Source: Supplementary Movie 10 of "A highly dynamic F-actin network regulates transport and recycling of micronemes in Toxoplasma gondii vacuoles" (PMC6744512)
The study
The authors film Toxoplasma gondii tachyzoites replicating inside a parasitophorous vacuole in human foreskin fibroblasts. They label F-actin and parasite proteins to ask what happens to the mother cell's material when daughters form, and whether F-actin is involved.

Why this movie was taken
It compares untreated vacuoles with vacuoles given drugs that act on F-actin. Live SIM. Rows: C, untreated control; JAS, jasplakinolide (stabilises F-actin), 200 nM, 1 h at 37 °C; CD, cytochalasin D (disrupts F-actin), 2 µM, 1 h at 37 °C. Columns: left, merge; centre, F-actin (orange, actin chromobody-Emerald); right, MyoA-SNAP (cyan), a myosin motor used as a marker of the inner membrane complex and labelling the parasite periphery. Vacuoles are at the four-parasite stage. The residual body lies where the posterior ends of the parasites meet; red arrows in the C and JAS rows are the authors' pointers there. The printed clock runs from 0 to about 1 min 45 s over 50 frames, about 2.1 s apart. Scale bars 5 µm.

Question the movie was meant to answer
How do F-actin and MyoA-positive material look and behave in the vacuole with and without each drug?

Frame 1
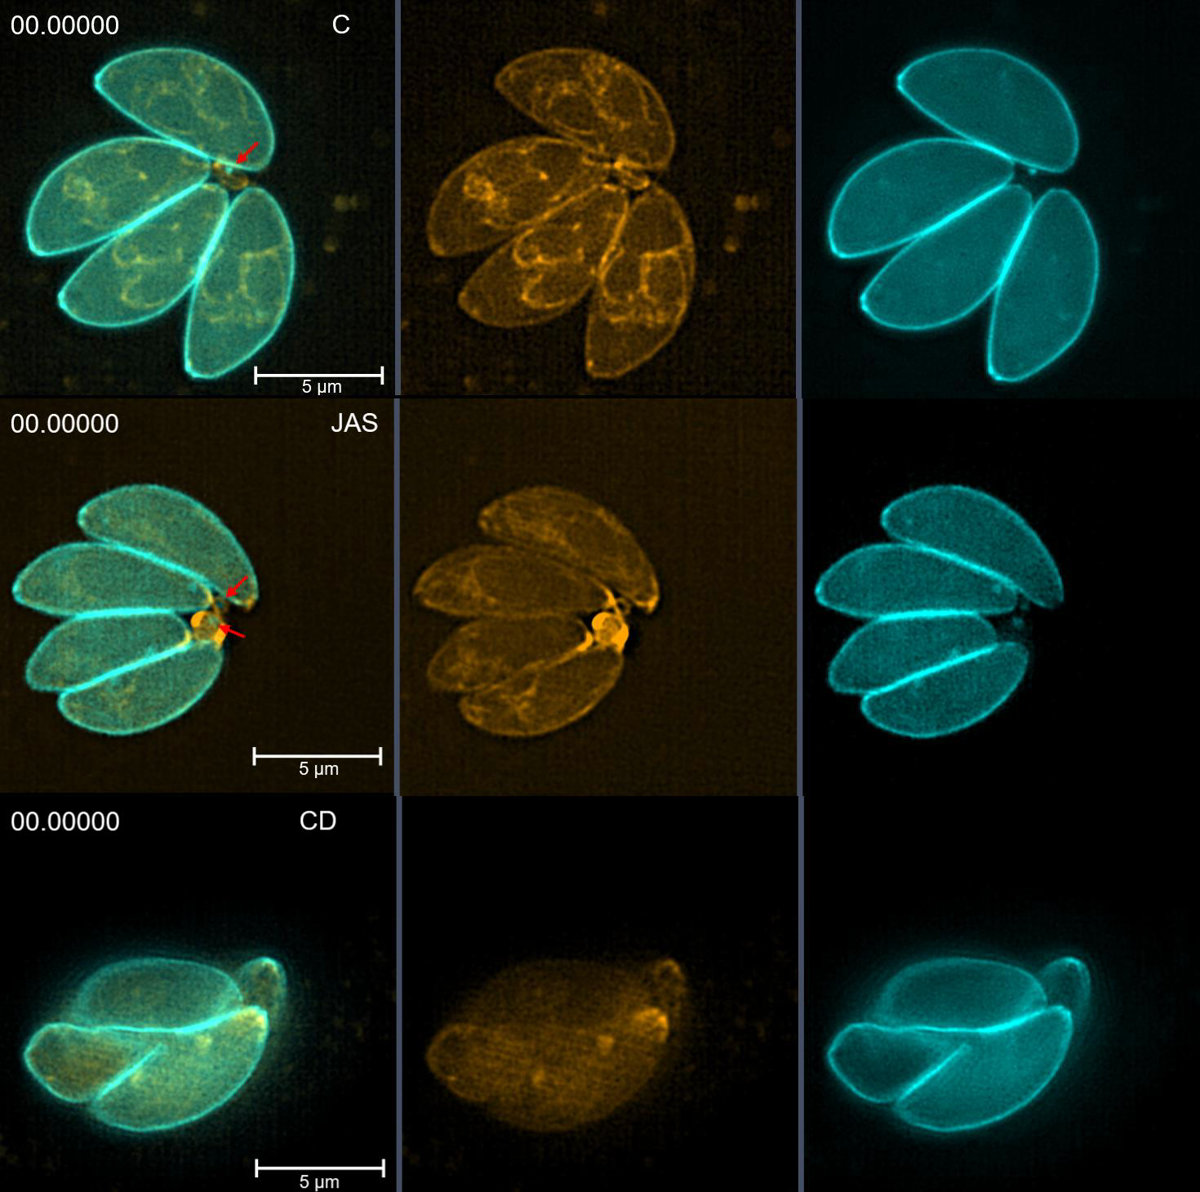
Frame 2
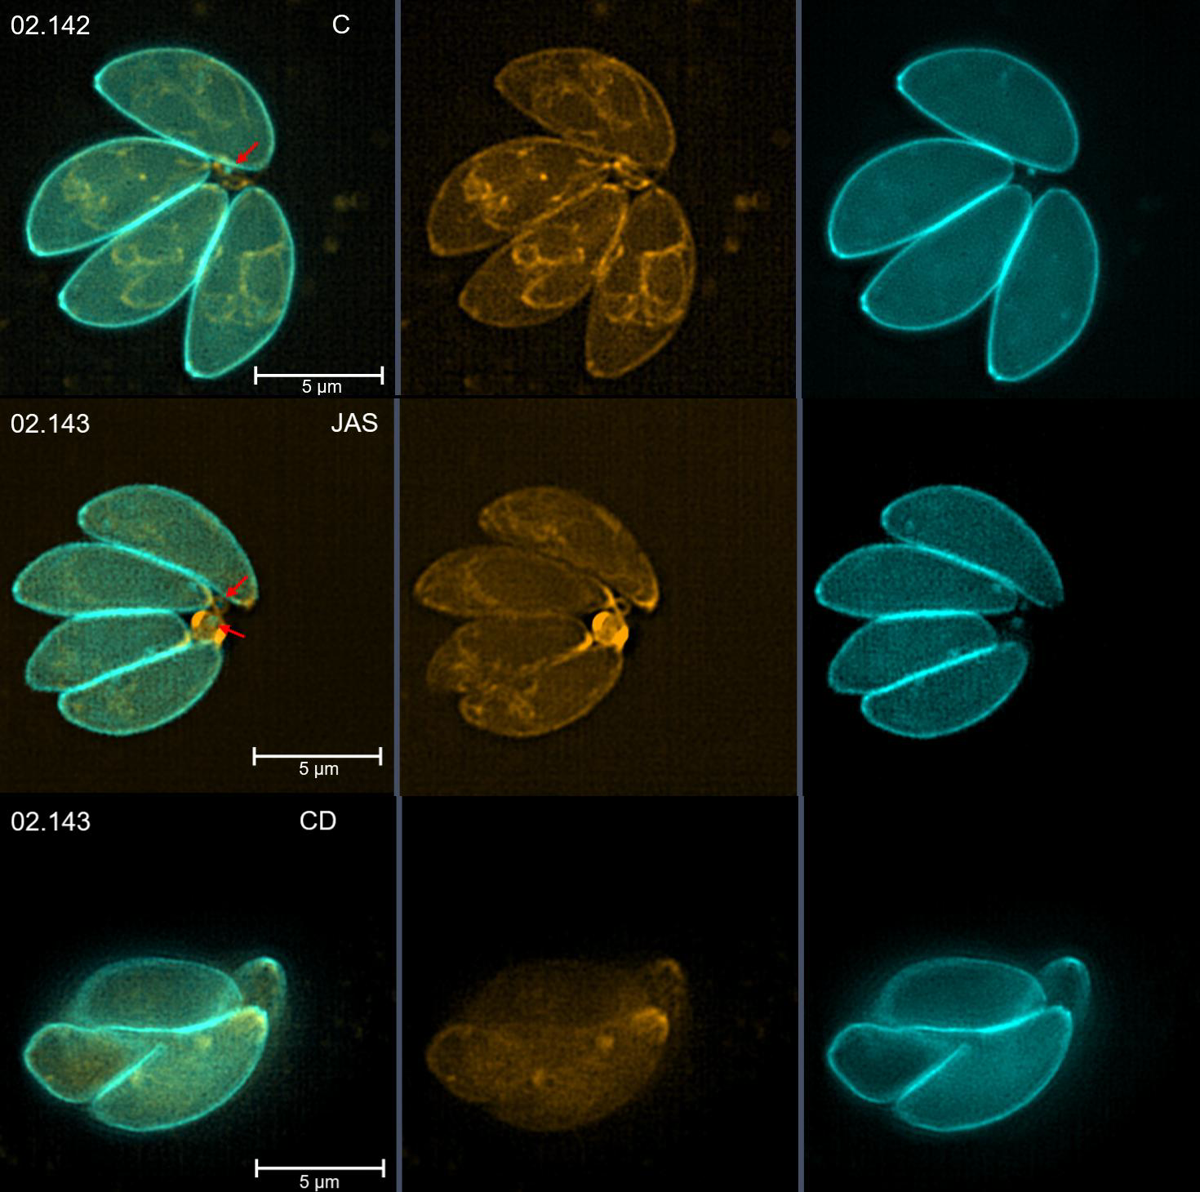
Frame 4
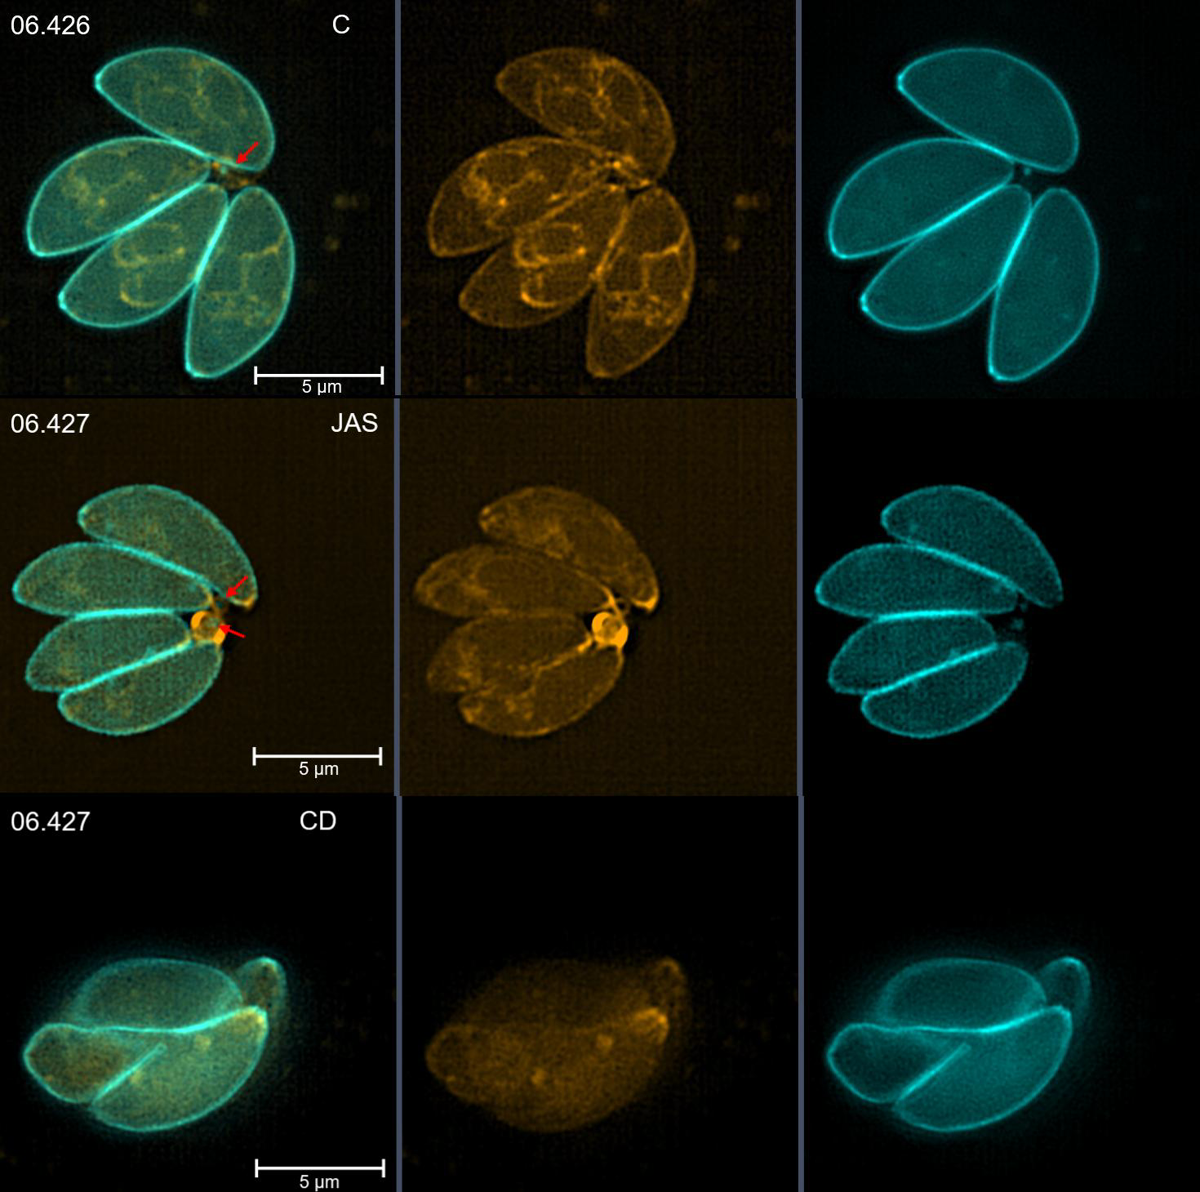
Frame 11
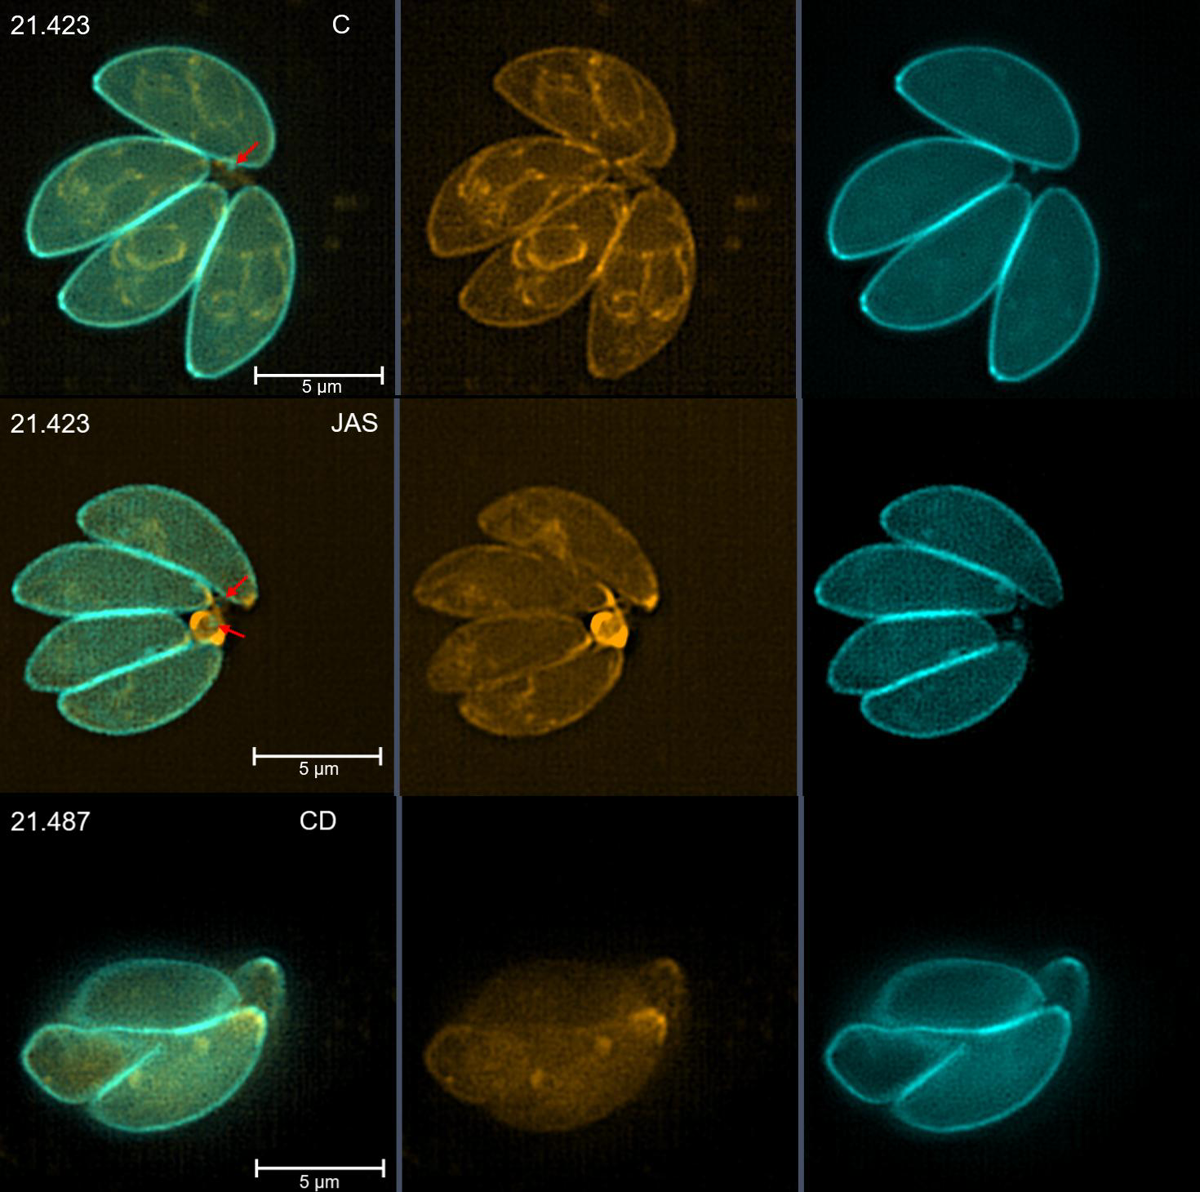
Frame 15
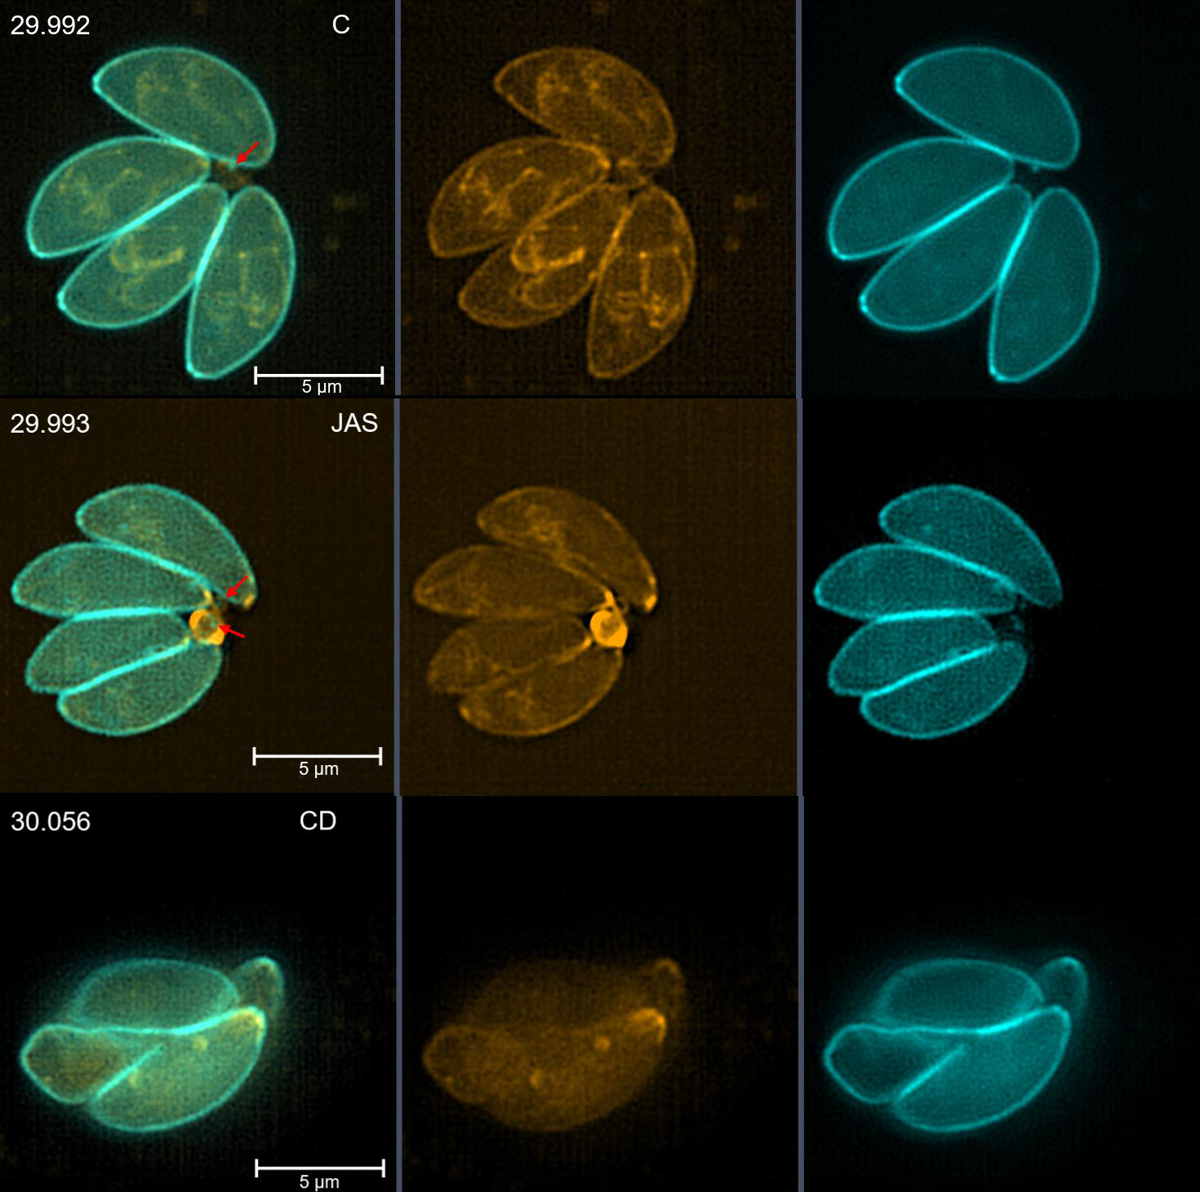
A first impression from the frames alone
The jasplakinolide actin mass hollows into a lopsided ring whose shape also changes. Seen: a rounded mass with a small dim centre becomes a clear ring by about 55-73 s, and after about 84 s it looks tapered toward its neck with a darker lumen, while the side away from the upper parasites stays thicker. Inference: stabilised filaments may be sliding or being pulled outward around a compartment, so a structure that should not turn over still rearranges. The persistent thick side suggests uneven accumulation or a tilted shell. Axial drift through a hollow sphere, or tilting of a cup, would produce the same sequence. Known: untreated residual bodies can have actin rings (PMC5375643), so the ring is not necessarily drug-made; the hollowing over time is the unexplained part.

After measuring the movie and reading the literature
Drug-stabilised actin ball empties into a ring
In the single drug-treated parasite vacuole filmed (1 of 1), the bright actin ball between the parasites keeps its outline but its centre dims, in under a minute, far more than its rim; a single-plane movie cannot tell whether material left the centre or the shell tilted or shifted in depth.

The test that would decide this, a fast z-stack with unclipped intensities and a membrane marker, is not in the data, and there is one vacuole (1 of 1). So the hollowing is seen; its cause is untested.

Tachyzoites in a vacuole meet at a residual body, a leftover pocket of mother-cell cytoplasm rich in actin. Untreated, this actin is mobile: the source paper shows rings with bundles moving round them, and in Movie 9b a sac-like residual body opens and closes loops. Jasplakinolide stabilises filaments, so one expects a bright, quieter structure.

In the jasplakinolide vacuole the ball is about 1.6 µm wide and already has a dim, textured core in frame 1. For about 50 s the core only fluctuates. From about frame 25 its signal falls by roughly 74% above background. The parasite bodies and the rest of the panel lose about 25-40% once background is subtracted, so bleaching explains perhaps a third to a half of the drop, but not all: against an unclipped sector of the rim the core still falls by about 60%. The outline barely changes. The 'thick side' is two opposed arcs that hold position until about frame 40 and then appear shifted by about 20 degrees; fading of the weaker sectors could mimic that.

Outward movement of actin is not shown. The thick arcs are clipped, and the object's total falls no more than the bulk, so rim gain is neither seen nor excluded. A hollow shell sliding or tilting through one optical plane would look much the same.

I looked for a focus control. The MyoA image becomes hazier and its edges widen as the core darkens, but the untreated and cytochalasin panels become hazier on the same timetable, so this says little about focus. Favouring real change, actin fine detail does not decline, and the MyoA pattern at the residual body changes less than the actin pattern. Against it, a neighbouring actin cap dims just before the core, a second MyoA spot weakens, and actin at the main MyoA spot falls clearly only in the last frames. None of these would detect a shift of a few tenths of a micrometre.

I put real remodelling or turning at about 48%, changing depth or tilt at 40%, and bleaching, clipping or reconstruction at 12%.

The source legend mentions only actin associated with MyoA vesicles after jasplakinolide; I found no report of hollowing in what I read. Changing rings without drug are known, so this is at most one drug-treated case of a known behaviour.

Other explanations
1. Depth drift or tilt of an unchanged hollow shell (about 40%). For: core loss without visible rim gain, fixed outer edge; neighbouring cap dims first; MyoA edges widen, fine detail falls 0.24 to 0.10 and halo rises as the lumen dims (rho -0.83). Against: the MyoA haze trend also occurs in the CD (0.125 to 0.07) and C (0.236 to 0.16) panels on the same timetable, so it is a poor focus gauge; halo and lumen are not correlated frame to frame (rho -0.13, p 0.36); MyoA pattern stays alike (0.82 or more). None of these would detect a shift of a few tenths of a µm. 
2. Bleaching plus display clipping alone (about 9%). For: bulk loss explains a third to a half of the lumen drop, and a clipped rim hides its own loss. Against: lumen falls about 60% relative to an unclipped rim sector. 
3. SIM reconstruction artefact (about 3%): dark fringes lie beside the bright rim, but the outer fringe is there from frame 1 while the lumen changes later. 
4. Active outward pulling by motors is a sub-case of the best explanation: not excluded, no direct evidence.

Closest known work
Nearest opened: PMC6744512 (source): untreated residual-body ring with circulating bundles; same structure and label, no drug and no core emptying. What is left as new is only that one JAS-treated residual body also changes in the image, with its core dimming. PMC5375643 (opened at search-word passages): chromobody network, JAS lengthens filaments and stabilises inter-parasite connections; no time course of a hollowing residual body under JAS in those passages. PMC6372287 (opened at passages): FRM3 in residual body and basal pole. PMC5477499 (opened at passages): MyoI in the residual body, shared cytoplasm with a mitochondrion through the connection, so actin-poor contents are plausible. Abstract only: PMC9678364 (simulated actin rings from treadmilling against contractility), PMC10902351 (Toxoplasma filaments treadmill rapidly), PMC4359923 (actin coats on fused vesicles).

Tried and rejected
MyoA fine detail and halo as a focus gauge: rejected because C and CD panels trend the same way. Bulk bleaching of -15%: withdrawn, it was not background-subtracted; about -25 to -40% after subtraction. 'Five times the bulk bleaching': withdrawn. 'Total drop supports drift': withdrawn, the drop is no larger than bulk loss. 'Steady spot contrast' and 'actin at the spot halves': narrowed, see against list. Object area and ellipticity: unreliable, neck inclusion. MyoA ridge position: wrong edge at two of four columns. First MyoA peak search stuck at the window corner, redone in a check. Rim gain cannot be tested because of clipping. Same metric on untreated Movie 9b: 0.16-0.34, fluctuating, no one-way trend. Movie 10's untreated residual body changes between filaments and loops.

